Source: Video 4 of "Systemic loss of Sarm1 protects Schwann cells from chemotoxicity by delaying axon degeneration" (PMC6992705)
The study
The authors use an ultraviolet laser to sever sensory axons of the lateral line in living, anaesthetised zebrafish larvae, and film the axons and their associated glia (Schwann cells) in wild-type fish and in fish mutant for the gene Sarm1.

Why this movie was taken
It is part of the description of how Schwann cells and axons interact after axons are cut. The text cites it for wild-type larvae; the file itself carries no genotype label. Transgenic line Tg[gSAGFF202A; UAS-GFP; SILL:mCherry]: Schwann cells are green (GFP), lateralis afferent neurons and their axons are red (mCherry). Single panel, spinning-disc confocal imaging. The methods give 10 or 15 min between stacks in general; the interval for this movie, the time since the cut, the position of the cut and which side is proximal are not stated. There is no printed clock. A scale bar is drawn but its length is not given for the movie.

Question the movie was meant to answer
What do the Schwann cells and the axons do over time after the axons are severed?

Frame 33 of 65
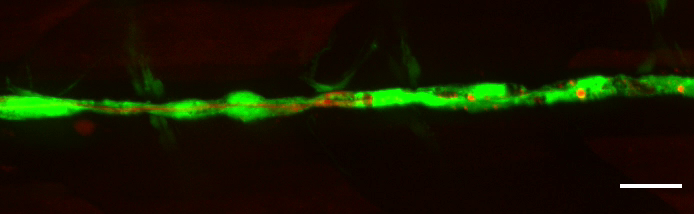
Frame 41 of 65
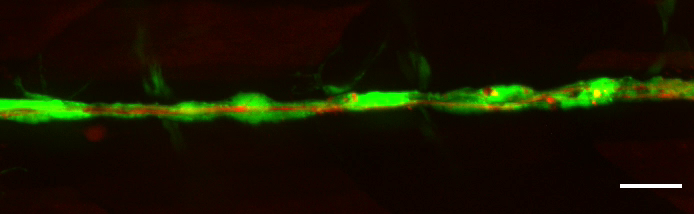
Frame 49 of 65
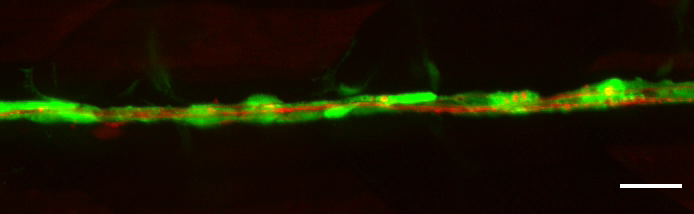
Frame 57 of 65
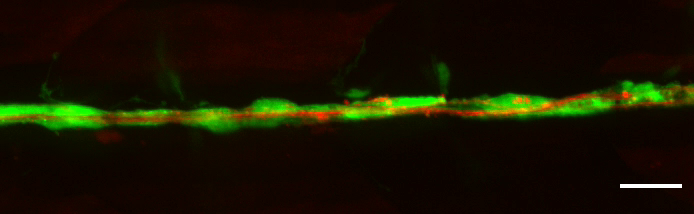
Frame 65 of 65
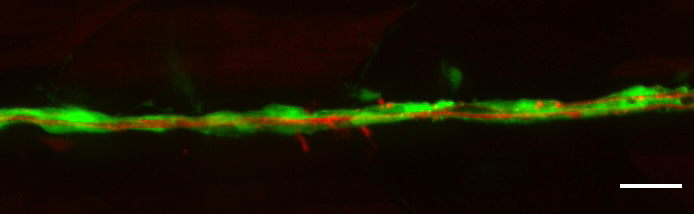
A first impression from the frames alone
Axons leave the nerve where a Schwann cell lobe has just moved away. Seen: a compact lobe separates below the nerve at 47-49, moves headward to about 52-54, then slides back under the rod by 57. A stalled axon swelling lies just headward of the rod, a faint fan appears at 56-57 and ventral processes extend from 58-59 to 65, with fainter dorsal ones late. Inference: a brief loss of glial cover at a Schwann cell junction may release axons sideways. Programmed exit of a follower toward a neuromast is an alternative.

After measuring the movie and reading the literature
Axon branches leave nerve near moving Schwann cell
As a cut fish sensory nerve regrew, one of three axon branches left it exactly where a Schwann cell lobe had just slid away, but the other two left through covered nerve, so losing the glial cover does not by itself explain the exits.

The first reader saw axons leave a regrowing lateral line nerve where a Schwann cell lobe had just moved away, and suggested that a brief loss of glial cover lets axons out. What is missing should come first: this movie has no label for sense organs or matrix and no manipulation of glia, and it holds one lobe event. Cause is therefore untested.

The motion is real. A compact green lobe separates below the nerve at frames 47-49, creeps headward to 52-53, and slides back under the rod-shaped cell by 57. Red signal bulges ventrally at 54-55 at its retreating edge, spreads as a faint fan, and is a process by 59-60. Ventral glial signal there falls sharply just before or as it appears. This is one exit of three.

The other two leave through nerve whose glial cover is above the median. One of those sites had been thinly covered a few frames earlier, which favours the reader, but it was barer still at frames 36-44, with axons inside, and no sustained exit followed. A longer bare stretch gives only a short stub. Two stubs do lie at poorly covered points, so three of five protrusions of any size favour low cover, too few to judge. In Movie 5 one axon leaves beneath continuous glia. In this small sample, bare nerve is neither needed nor enough.

Could the place be fixed instead? Before regrowth, 48 of 50 red specks below the nerve lie in one seventh of its length, near a segment boundary. I first placed all three exits in that zone, but my drift estimate was too small. With local tracking, two of three remain by the nearest references, the third lies outside, and a shift test is not significant (p = 0.18). The specks may simply be shed debris. A fixed zone is thus only a leading guess (about 40%), ahead of unguided sprouting (about 30%).

The delay behind the pioneers, about 3.5-5.3 h if frames are 10-15 min apart, resembles the roughly 6 h published for follower axons leaving at matrix gaps (PMC12848573). Straying without Schwann cells is known (PMC4457030, PMC4214607). The source paper does not report this event in its text, Figs 5-8 or supplementary text.

What is left is one filmed coincidence. Ablating single Schwann cells at and away from branch points, with matrix and hair-cell labels, would test it.

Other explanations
R1. Local, brief loss of glial cover releases axons (first reader), about 12%.
For: A/B, 1 of 3 sustained exits; both stubs are at low cover; C's site had been thinly covered 6 frames earlier.
Against: C and D, 2 of 3, leave through covered nerve. C's site was bare at f36-44 (13-37) with axons already in the nerve, and no sustained exit followed then. The stretch x about 400-500, bare f46-58, gives only a short stub. In Movie 5 one axon leaves ventrally at f12-28 under continuous cover. Projection images cannot show cover in depth.
R2. Unguided sprouting, unrelated to glia or a target, about 30%.
For: D lies outside the debris zone, p = 0.18 for the zone, stubs elsewhere, wandering branches in Movie 6.
Against: the three exits are close together in space (about 60 px) and time (f54-65).
R3. A Schwann cell at a branch point times or leads the first exit, about 10%.
For: timing of A/B; PMC12848573 places special Schwann cells at exit points.
Against: one event, no marker.
R4. Focus, compression, or axons pushing the lobe, about 3%. The later processes are plainly real; a depth shift for the fan at f56-58 is not excluded.
Other, about 5%.

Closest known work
Nearest: PMC12848573 (opened by search terms; preprint PMC12330684 not opened). Regenerating followers leave the lateral line nerve ventrolaterally about 6 h after pioneers, through pre-formed matrix gaps near special Schwann cells, and prefer the natural gap to another. Same: nerve, follower delay, ventral exit. Differs: no tracking of one Schwann lobe moving off.
PMC4457030 (opened): same line; axons follow Schwann bridges and stray without Schwann cells. Differs: wound gap or whole-glia loss.
PMC4214607 (opened): axons divert ventrally or dorsally without Schwann cells. Differs: whole-population loss.
Left as new: one filmed coincidence of a lobe withdrawal and a first exit.

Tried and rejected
Splice or jump artefact: none at f46-65. Bare glia as necessary: 2 of 3 exits are covered. Bare glia as sufficient: x 400-500, and C's site at f36-44. All three exits in the early debris zone: true only with my first, too small drift values; withdrawn after local tracking, 2 of 3 and p = 0.18. The bulging-cell drift track is uneven and was used only as a cross-check. Movies 1 and 3 as glial controls: macrophage label. Speck counts dorsally and after f8 are contaminated by muscle edges and a moving red cell.

